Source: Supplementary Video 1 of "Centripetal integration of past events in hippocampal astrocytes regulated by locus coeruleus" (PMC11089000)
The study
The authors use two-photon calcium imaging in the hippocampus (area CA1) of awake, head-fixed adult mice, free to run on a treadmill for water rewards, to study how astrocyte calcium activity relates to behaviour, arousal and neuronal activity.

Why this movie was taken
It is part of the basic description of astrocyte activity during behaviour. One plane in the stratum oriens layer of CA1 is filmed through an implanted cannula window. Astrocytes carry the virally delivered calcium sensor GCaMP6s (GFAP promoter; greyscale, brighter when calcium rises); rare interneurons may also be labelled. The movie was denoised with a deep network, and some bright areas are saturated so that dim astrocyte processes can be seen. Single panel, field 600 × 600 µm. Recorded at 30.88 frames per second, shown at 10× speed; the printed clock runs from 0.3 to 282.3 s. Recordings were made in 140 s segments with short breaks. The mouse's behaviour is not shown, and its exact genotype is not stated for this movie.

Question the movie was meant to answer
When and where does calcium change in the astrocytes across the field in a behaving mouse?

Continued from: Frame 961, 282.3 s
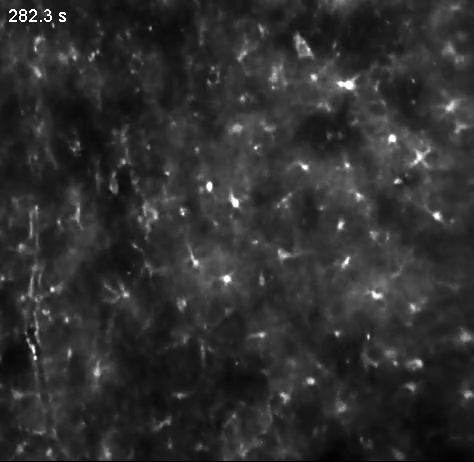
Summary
Astrocytes in CA1 stratum oriens alternate between local calcium activity and events shared across the field. Seven such events start near 11, 61, 84, 112, 153, 190 and 245 s, and another begins at about 279 s as the movie ends. They differ mainly in strength. The first, second and fifth are large and recruit nearly all somata, the third, fourth and seventh recruit about 40-50% of them strongly, and the sixth is a low plateau. Smaller shared rises at 42-57 and 216-232 s blur the line between event and rest. In each event fine processes rise first, and the zone beside the soma follows the outer territory by a median of 0.7-1.3 s (about 2.7 s in the slow fourth event). Perivascular endfeet often rise early but do not lead consistently. In the large events fine processes also recover about 1-3 s before cell bodies, and recovery takes about 10-20 s. Separated cells rise within seconds with no consistent travelling front, so a shared input is the likeliest trigger. From other work this is probably noradrenaline: locomotion-evoked astroglial calcium needs the α1A-adrenergic receptor in cerebellum and is blocked together with noradrenergic activation in visual cortex [PMC7710743]. IP3-driven store release would then amplify the rise, with SERCA and membrane extrusion ending it; none of these molecules was measured here. The segment break falls at about 142 s and leaves a gap of unknown length and a lasting shift of about 1 µm.

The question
Calcium changes in repeated field-wide episodes separated by quieter periods with single-cell flares, such as at 7.7 and 53 s. Within an episode it usually appears first in fine processes and then in somata, with cell-specific delays. The movie answers "where" clearly for the larger structures and "when" clearly on its own clock. Quiet frames (0.3, 148 s) against active ones (20, 67, 161 s) show the contrast; 153.0-160.3 s shows recruitment from processes to whole cells. It does not tell us when relative to behaviour, because running, pupil and reward are not shown. Saturation and denoising also limit judgement of amplitude and of the finest processes.

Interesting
1. Some cells keep their place in the order, at least in large events. The zone around the central astrocyte's soma rises 1-2 s late and peaks 2-5 s late, and the chain's far soma peaks late every time. Across somata, onset order in the fifth event correlates with the first (0.56) and second (0.42), but weakly or not at all between the weaker events. This could reflect stable differences in receptors, stores or clearance. I am moderately sure, because saturation and expression level could mimic part of it. Test: rank latencies over many unsaturated events and days, then apply uniform noradrenergic or chemogenetic Gq stimulation.

2. Calcium moves from the outer territory toward the soma in about two thirds to three quarters of cells, and weaker events recruit fewer somata strongly. In cortical astrocytes the soma responds only once about 23% of arbor domains are active, and whole-cell surges need IP3R2 [PMC11649242]. I am fairly sure of the direction, unsure whether such a threshold acts here. Test: volumetric imaging during graded locus coeruleus stimulation, with and without astrocytic IP3R2.

3. Small spots that ignore astrocyte events dim by 20-30% at 61-66, 83-90, 153-160 and 280-282 s, around four of the onsets and before the peaks. This is probably brain motion, so the mouse may have moved just then, but the first, fourth, sixth and seventh rises lack a clear match. The rounded cell above the vessel dims at these moments too. Its other, roughly twofold transients last a few seconds and mostly lack such a match, so it is probably an active interneuron. I am moderately sure of the motion, unsure of its cause. Test: film running and pupil in parallel, with a calcium-insensitive marker to measure focus.

